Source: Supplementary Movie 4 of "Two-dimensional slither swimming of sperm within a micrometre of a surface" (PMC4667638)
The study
The authors use total internal reflection fluorescence (TIRF) microscopy to film live human and bull sperm very close to a glass surface, and compare their swimming there with swimming in bulk fluid.

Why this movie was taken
It shows human sperm (label "Human") near the glass bottom of a dish, to look at cells swimming near one another. Live sperm are stained with the green fluorescent dye SYBR 14. TIRF lights only a thin layer, about 1.2 µm, above the glass, and the signal falls off with distance, so a cell nearer the glass gives a stronger signal. The image is inverted and contrast-adjusted: fluorescence is dark on a pale background. Single panel. The paper's TIRF recordings were taken at 50 frames per second and the movie is said to play in real time; no clock is printed. The caption says "videos", so the file may join several clips. The medium is not stated for this movie; the study used raw semen and methylcellulose media of nominally 20, 100 and 250 mPa·s. Scale bar 20 µm.

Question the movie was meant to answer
How do human sperm close to the surface move relative to their neighbours?

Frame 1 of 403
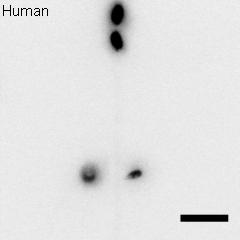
Each human sperm is a haploid nucleus packed into a flattened head about 5 µm long, driven by a flagellum roughly ten times that length. Dynein motors slide the axonemal microtubules, and ATP from glycolysis and midpiece mitochondria powers the bending waves. SYBR 14 enters living cells and binds DNA, so we follow the heads, while the tails that push them are essentially invisible here. At this scale viscosity dominates: a sperm stops almost at once when its beat stops, and its neighbours feel the flow it creates. In other work, sperm gather at walls through hydrodynamics and tail contact, and the surface can restrict head rolling. The movie asks whether cells confined there keep independent paths or move in relation to one another.

Four heads lie within the thin illuminated layer. Two give a saturated signal, which enlarges their outlines; they probably sit closest to the glass, although dye loading could contribute. They lie nearly end to end, about 11 µm between centres, well within a tail's length, so flagellar contact or flow coupling is possible. The other two, about 19 µm apart, are fainter, one rounded and one narrow, suggesting heads that are higher or tilted. One frame cannot show who is swimming, or which way.

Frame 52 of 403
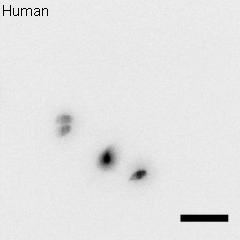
Two sperm swim together as a pair: the heads that started close in tandem travel about 45-50 µm in roughly 1 s (taking 50 frames/s) and bend their paths the same way. They hold an 11 µm gap at first. The leader then slows slightly while the follower keeps its pace, closing the gap to about 4.5 µm as the turn brings them nearly abreast. The follower has been swimming alongside the leader's flagellum, so flow coupling or tail contact could explain this; two similar cells circling along the same wall is an alternative.

Both heads fade steadily, which fits a shared rise or tilt away from the glass. It also favours height over dye loading as the reason for their earlier strong signal.

The other two do not share this motion. One creeps about 10 µm while its signal becomes compact and stronger, probably by tilting or settling toward the glass; its neighbour shifts only about 2 µm, so it is nearly immotile or tethered.

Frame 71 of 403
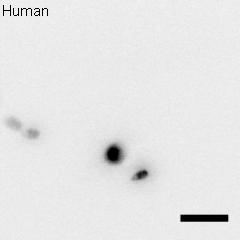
The paired sperm keep a shared heading but not a shared speed, so their heads are not rigidly joined: the cell that began behind now overtakes the former leader. They swim abreast, about 5 µm apart, for the first 0.1-0.2 s. The former follower then quickens while the former leader slows, covering about 22 and 14 µm in 0.38 s (roughly 57 and 36 µm/s, at 50 frames/s), and the gap reopens to about 9 µm. Both go on turning the same way and stay nearly parallel, which fits loose flow coupling or sliding flagella, though two independent swimmers on similar wall-guided curves would look the same. The speed difference could reflect beat strength, height above the glass, or drag from the neighbour's flow.

Both continue to fade, the one now in front more, so they are probably still rising.

The strongly fluorescent sperm creeps on at about 9 µm/s as its head signal becomes rounder and saturated, suggesting it is reorienting or pressing closer to the glass. Its neighbour still barely moves, so closeness alone does not make sperm travel together.

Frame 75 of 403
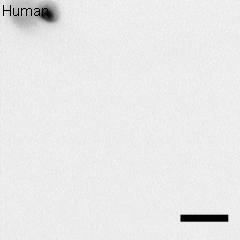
This is a new clip with different sperm: all four earlier heads vanish between one frame and the next (0.02 s at 50 frames/s), which neither the swimmers nor the creeping and near-stationary cells could do. The earlier pair's fate is therefore unknown, and its shared course was followed for only about 1.4 s.

Two new sperm heads now lie close together at the edge of the field, roughly 10 µm between centres, again well within a flagellum's length. One head gives a strong, compact signal, so it probably lies near the glass. Its neighbour is faint and spread well beyond a 5 µm head, which suggests it sits higher and out of focus, or is tilted; the label hides part of both. Neighbours can thus be close sideways yet probably at different heights, with unequal wall drag. Over the first 0.06 s the faint cell comes farther into view while the strong one stays within about 1 µm of its place, so they do not appear to be travelling together. The strong head does change, from a pointed streak to a blunter oval, probably as it tilts.

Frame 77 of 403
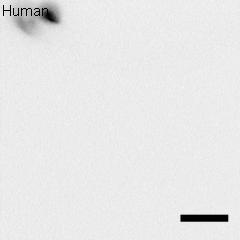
Both sperm are turning their flattened heads relative to the glass, probably through the rolling or rocking that accompanies the flagellar beat. Within 0.04 s (at 50 frames/s) the strongly fluorescent head narrows from a blunt oval to a slim, pointed streak with a faint halo along one flank, the same shape it had when this clip began. That fits one edge of the head repeatedly dipping toward the glass while the other lifts out of the strongest illumination. Its neighbour changes from a diffuse patch to a more defined crescent, also with a one-sided rim, so part of that head has probably come closer to the surface.

Only the faint sperm is clearly coming farther into the field. The strong head swings by about 1 µm and has merely returned to where it was three frames before, so it is rocking in place rather than swimming. The two heads sharpen together, which beat-linked coupling could produce, but three frames cover less than a rocking cycle and cannot separate synchrony from coincidence. Nor can they distinguish a full roll from a side-to-side rock.

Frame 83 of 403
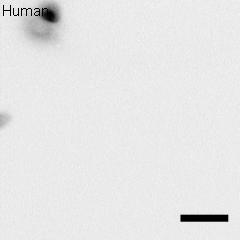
The two neighbouring sperm move differently: the fainter one swims farther into the field while the strongly fluorescent one stays in place. Over 0.12 s (at 50 frames/s) the faint head advances about 6-7 µm, roughly 55 µm/s, though its diffuse outline makes that approximate, and the gap between centres narrows from about 11 to 8 µm as it draws alongside. Its crescent has spread into a hazy patch, so it has probably risen or tilted away from the glass; less wall drag might help it move faster.

The strong head changes from a slim streak back to a blunt oval. That fits reversible rocking or rolling near the surface, but the frames do not show which.

A third sperm, about 40 µm away, brings the tapered end of its head in from the side, probably by swimming, though descent into the illuminated layer could contribute.

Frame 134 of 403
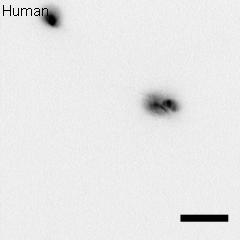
Two sperm that arrived separately have met and now swim as a pair. The third cell enters at about 73 µm/s while the faint one leaves its nearly stationary neighbour at about 55-70 µm/s, and their separation falls from about 40 to 7 µm in roughly 0.5 s. Their heads then overlap and travel about 30 µm together at around 60-70 µm/s. Which head is which cannot be followed through the overlap; if the one that emerges hazy is the formerly faint cell, the third cell continues an even, gentle curve through the encounter, while its partner swings some 15-20° the opposite way, onto the shared course. Contact or flow coupling may have redirected it, but a turn of its own remains possible.

The faint cell's hazy head becomes saturated just before overlap, so it probably descended or tilted toward the glass. It keeps its speed there, which weakens my suggestion about wall drag. The merged signal later dims and breaks up, probably as the heads shift or rise; a faint thread behind them may be a flagellum.

The stationary sperm still rocks in place, probably tethered.

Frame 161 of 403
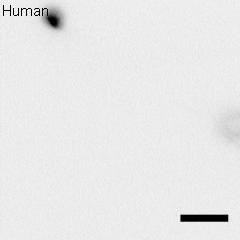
The two sperm keep travelling together but slide out of overlap into tandem, so the earlier break-up of their shared signal was largely two heads separating. The leader covers about 25 µm in 0.36 s and the follower about 22 µm (roughly 70 and 60 µm/s at 50 frames/s), widening the gap between heads from about 6 to 10-11 µm. Both paths bend the same way; the leader leaves the field and its partner, now at the edge, is following. At this spacing the follower's head lies beside the leader's unseen flagellum, where contact or flow could guide it, though similar wall-guided curves remain possible.

The pair does not stay at one height: the follower spreads into a faint defocused disc, probably by rising from the glass, while the leader remains a compact head that strengthens and then dims, perhaps as it rolls or tilts. Loose coupling seems likelier than firm adhesion.

The solitary sperm keeps rocking in place about five times a second, within the 4-8 per second reported for rolling heads of optically trapped human sperm (PMC9790903), so its flagellum is probably still beating against a tether.

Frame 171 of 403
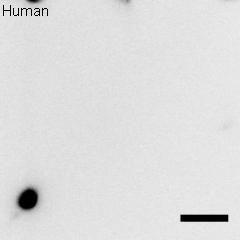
The follower swims out of the field within about 0.1 s, so both members of the pair leave one after the other by the same edge, and the tethered sperm is left rocking alone. A new clip with different sperm then begins: between one frame and the next (0.02 s at 50 frames/s) the overall background shifts, the long-stationary sperm is gone, and a saturated head lies about 75 µm from where it was, far beyond what any swimmer here could cover.

The new sperm's head is probably very close to the glass and lying flat, although heavy dye loading could look similar; saturation swells it to about 8-9 µm. A faint taper at one end is probably the neck and midpiece, which would point the head into the field. Two more cells show only at the far edge, about 40 µm apart and over 80 µm away. With no close neighbour, this sperm may show how one swims alone, but one frame cannot show that it is moving.

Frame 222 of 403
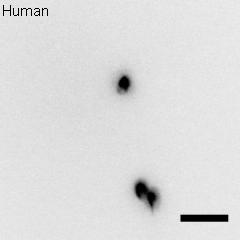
Two fast sperm are drawing together into a pair while others in the same field keep separate paths. The pair's heads enter about 13-14 µm apart and follow nearly parallel courses for 0.68 s (at 50 frames/s). One, at about 100 µm/s, gains on its neighbour at about 90-95 µm/s, and the gap shrinks to about 6 µm. Flow attraction or sliding flagella could cause this, as could slightly converging, independent paths: their courses differ by only a few degrees.

The slower partner's head twice spreads into a hazy patch and becomes compact again, so it probably rolls or briefly rises from the glass without leaving its neighbour.

A third sperm starts within 20 µm of that partner but swims at only about 45 µm/s, on a course some 45-50° away from theirs, and is left behind. Starting within a tail's length therefore does not guarantee pairing; similar speed and heading probably matter.

The solitary sperm is motile, crossing the field at about 90 µm/s with the faint thread behind it at first, as the neck reading predicted. Its head flickers between saturated and ring-like, then fades almost completely before it leaves view, so it probably tilts repeatedly and finally rises from the surface.

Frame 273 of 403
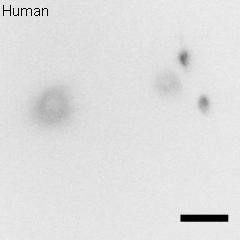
The first pair stays together until it leaves the field about 0.2 s later (at 50 frames/s), although its gap has stopped closing (6 to about 7 µm). The slower sperm keeps its own course, with its flagellum faintly visible behind. A new clip then begins with different cells.

It opens with three sperm leaving by different edges. Behind one of them a thread some 30 µm long lies near the glass and changes within 0.04 s from nearly straight to arched, probably its flagellum caught in mid-beat.

Three others then enter in broadly the same direction at about 65-80 µm/s, their heads 12-21 µm apart. Two draw from about 16 to 12 µm, so this is a loose group rather than a tight pair. Flow coupling could align them, but so could a shared starting direction. Another crosses toward them without joining.

Neighbours change height independently: one head spreads into a ring and then a faint patch, while the crossing sperm turns from saturated to ring and back before fading, probably as it tilts or dips repeatedly.

Several tapered ends lead, one opposite a faint flagellum, so taper alone does not identify the neck.

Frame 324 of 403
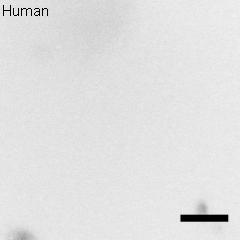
Two of the three grouped sperm have formed a pair, aligning their headings while each keeps its own speed. The one behind swims at about 70 µm/s and the one ahead at about 55 µm/s (at 50 frames/s). Their heads close from about 12 to 4 µm, run side by side for roughly 0.2 s, then separate to about 11 µm as the faster cell takes the lead. The slower cell turns roughly 25° after they come together, which could reflect flow coupling or flagellar contact; but the faster cell bends some 10-15° the same way, so a shared wall-guided curve is also likely. Any coupling is too weak to match speeds. The third group member keeps its course and fades, probably rising out of the illuminated layer.

A fast sperm (about 100 µm/s) passes the other way, some 25 µm from the pair, without joining, so proximity with opposed headings is not enough.

The crossing sperm saturates again, then becomes a broad haze while turning away, so it keeps dipping toward the glass before it lifts, perhaps with each roll. A small dot and thread left near the glass may be its flagellum.

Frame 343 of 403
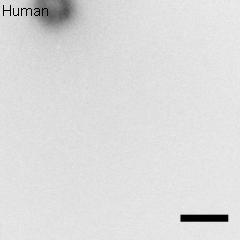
The pair drifts apart from our view rather than visibly splitting: the faster sperm, already faint when it took the lead about 11 µm ahead, disappears first, and the slower one swims on along much the same course. The trailing sperm covers about 10-11 µm in 0.18 s (roughly 60 µm/s at 50 frames/s), passing behind the scale bar before leaving the field, so losing sight of its leader neither stopped nor clearly redirected it. We cannot tell whether the two remain coupled beyond the illuminated layer.

Where the crossing sperm became a haze, a 3-4 µm streak and then a faint thread appear about 16 µm apart within 0.06 s. That is too fast for swimming here, so these are probably successive parts of a beating flagellum touching the glass layer while the head sits higher.

Another sperm then enters alone. Its signal saturates and spreads into a broad ring within 0.12 s, probably as its head dips, then lifts or tilts; the spreading makes its speed unreliable.

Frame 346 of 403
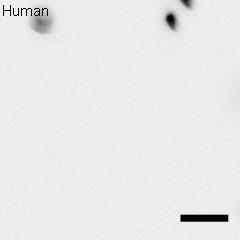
This is a new clip, so the sperm that spread into a ring cannot be followed further. In a single step (0.02 s at 50 frames/s) the background lightens overall and a saturated head appears already several µm inside the field, faster than any swimmer here could arrive. The faint, clear-edged disc near the ring's position is therefore probably a different sperm, its head high or tilted.

The saturated sperm is swimming: it advances about 3-4 µm in the clip's first 0.04 s, tapered end first, roughly 90 µm/s. A second strongly fluorescent head comes in behind it from the edge, also tapered end first. Both probably lie close to the glass, roughly 10 µm between centres, obliquely one behind the other and pointing broadly the same way. Their flagella could therefore overlap or share flow, and they are candidates for another pair. The faint sperm is over 50 µm from them, about a flagellum's length, so any coupling should be weak; it barely moves over these frames.

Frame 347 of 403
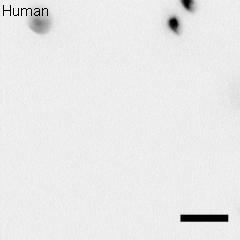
The two strongly fluorescent sperm are both moving farther into the field, so the candidate pair shares at least a general direction. In one frame (0.02 s at 50 frames/s) the fully visible head advances about 2 µm obliquely, tapered end first, while its partner's tapered tip comes in by roughly 1 µm. That suggests about 100 µm/s for the first, but the side-to-side head swing of each beat could supply part of such a short step. The partner is still cut off by the field's edge, so neither its speed nor a change in the roughly 10 µm gap can be judged. The leading taper again argues against it always marking the neck; it may be the front of a tilted head.

The faint sperm shifts just under 1 µm, slightly away from the pair's course, and stays diffuse, so its head probably remains high or tilted. A very faint haze strengthens slightly at the adjacent edge, possibly another head well above the glass.

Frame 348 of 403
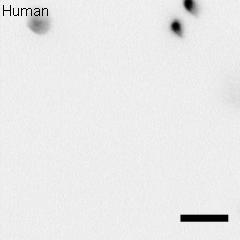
The two sperm swim farther into the field on nearly parallel courses, which makes them a stronger candidate pair, though 0.02 s (at 50 frames/s) is too short to show coupling. The head that entered first advances about 1.5 µm. Its partner's tapered tip moves about 2-2.5 µm the same way, and most of that head is now in view, putting the centres about 11 µm apart. The partner may be gaining, but beat-linked head swing and its cut-off outline make the difference unreliable.

In both heads the saturated core now sits toward the rear and the leading taper is paler. Each front has probably tilted slightly up from the glass, as it might during the beat; one step cannot show whether the two beats are synchronised.

The faint sperm moves less than 1 µm and stays diffuse. The weak haze at the adjacent edge reaches slightly farther in, which supports another head high above the glass.

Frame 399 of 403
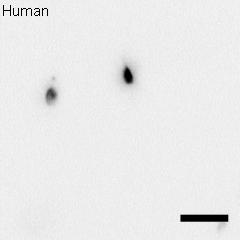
The candidate pair separates: sharing a general heading at 11 µm was not enough to hold these sperm together. The second cell swims at about 105-110 µm/s against 80-85 µm/s for the first (at 50 frames/s), draws abreast, and leaves the field with the gap widened to about 13-14 µm, its signal fading as it probably rises.

The weak haze was indeed another sperm high above the glass. It swims obliquely across the pair at about 100 µm/s, its out-of-focus head passing within about 2 µm of the first sperm's in projection, yet neither visibly changes course. Sperm can thus cross at different heights without deflecting each other.

Another sperm then enters at about 90 µm/s, passes the remaining one at about 15 µm on a roughly opposed heading, and continues a steady turn of about 60°. It becomes saturated while the cell it passed fades, so one probably descends as the other rises. The two members of the pair and this newcomer all curve the same way although their headings differ, which strengthens wall-guided turning as an alternative to coupling for the shared bends seen earlier.

The initially faint sperm swims alone at about 30 µm/s, saturating and then dimming as it probably dips and lifts. A dot about 7 µm behind its head keeps station, probably part of its midpiece or flagellum, indicating head-first swimming.

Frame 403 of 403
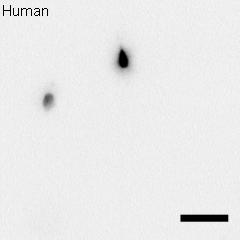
The last two sperm go separate ways: about 33 µm apart and on nearly opposed headings, they swim past each other without turning together, and their gap widens to about 36 µm. A tail could span that distance, so opposed headings again seem to go with no pairing.

The saturated sperm swims about 7 µm in 0.08 s (roughly 90 µm/s at 50 frames/s), tapered end leading. Its head axis swings by some 20° and back past its course, probably the side-to-side yaw of each flagellar beat. Its core broadens slightly, so it stays close to the glass.

The slower sperm keeps about 30 µm/s and dims a little. The dot trailing it moves with the head and then fades, supporting a midpiece or flagellar segment that lifts away. A faint streak by the far edge also vanishes, probably the last trace of the departing cell.

Across these clips, neighbours with similar headings often travelled together briefly, but loosely and reversibly.

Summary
Each human sperm is pushed by a dynein-powered flagellum. SYBR 14 marks the DNA in its head, so brightness reports closeness to the glass, though tilt and dye loading also count. Over about 8 s (at 50 frames/s), five clips show mostly motile sperm at roughly 30-110 µm/s, with a few creeping or nearly stationary.

From 0 to 1.4 s, two sperm in tandem turn together, come abreast, and the follower overtakes, while two others do not join. From 1.4 to 3.4 s, one sperm leaves a rocking, probably tethered neighbour, meets a newcomer, overlaps it and swims on in tandem until both leave. From 3.4 to 4.7 s, two fast cells converge from 13-14 to about 6 µm while others take separate paths. From 4.7 to 6.9 s, three sperm leave, one with its bending flagellum briefly visible; two members of a loose group then align, pass side by side and spread out again. From 6.9 to 8.0 s, a candidate pair separates, a sperm higher up crosses over it without deflecting it, and opposed swimmers pass without pairing. Heads repeatedly change brightness, probably as they dip, lift and tilt.

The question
Near the surface, human sperm with similar headings often travel alongside or in tandem with a neighbour, with heads about 4-14 µm apart, for roughly a second or so in view. The pairing is loose: partners keep their own speeds, swap the lead and drift apart, unlike the head-to-head attachment described for human sperm groups entering viscous media (PMC10164193). Proximity alone is not enough, because slow, tethered or oppositely heading neighbours did not pair.

The movie answers this partly. Frames 1-71, 83-166, 171-236 and 273-324 show paired travel; frames 344-403 show separation, crossing and passing. It does not show that one sperm causes another's course, because tails are mostly unseen, clips are short and probably selected, and most tracked cells curve the same way whether paired or alone. In bull sperm in non-elastic fluids, transient pairs were seen but rare (PMC5466690), so selected clips cannot tell how common pairing is.

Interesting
1. One sperm apparently turned 15-20° onto its partner's course around close contact (frames 83-134), against the usual sense of curving here, which makes coupling more plausible; its identity through the overlap is inferred. Another turned about 25° (frames 273-324), but its partner bent the same way. Confidence that coupling aligns direction is low. Imaging heads and flagella together at high speed, and comparing turns with those of isolated cells, would test this.

2. Heads swung between saturated streaks, ovals and hazy rings (frames 72-83, 171-222, 254-324). The tethered head did so about five times a second, within the 4-8 per second reported for rolling of optically trapped human sperm (PMC9790903), suggesting rocking or rolling that brings one edge to the glass. I am fairly confident of height or tilt changes, but not of full rolls. Faster TIRF with simultaneous three-dimensional imaging of head and tail would separate them.

3. Most tracked sperm, across all five clips and on different headings, curved in the same sense; a few ran straight or turned slightly the other way. This possibly reflects a chiral beat near the wall, and it would make neighbours with similar headings bend together without any coupling. Uniform flow would not readily give one turning sense on many headings. Confidence is moderate, as the tracks are few and short. Tracking many isolated cells at upper and lower surfaces, with immotile sperm reporting flow, would test it.

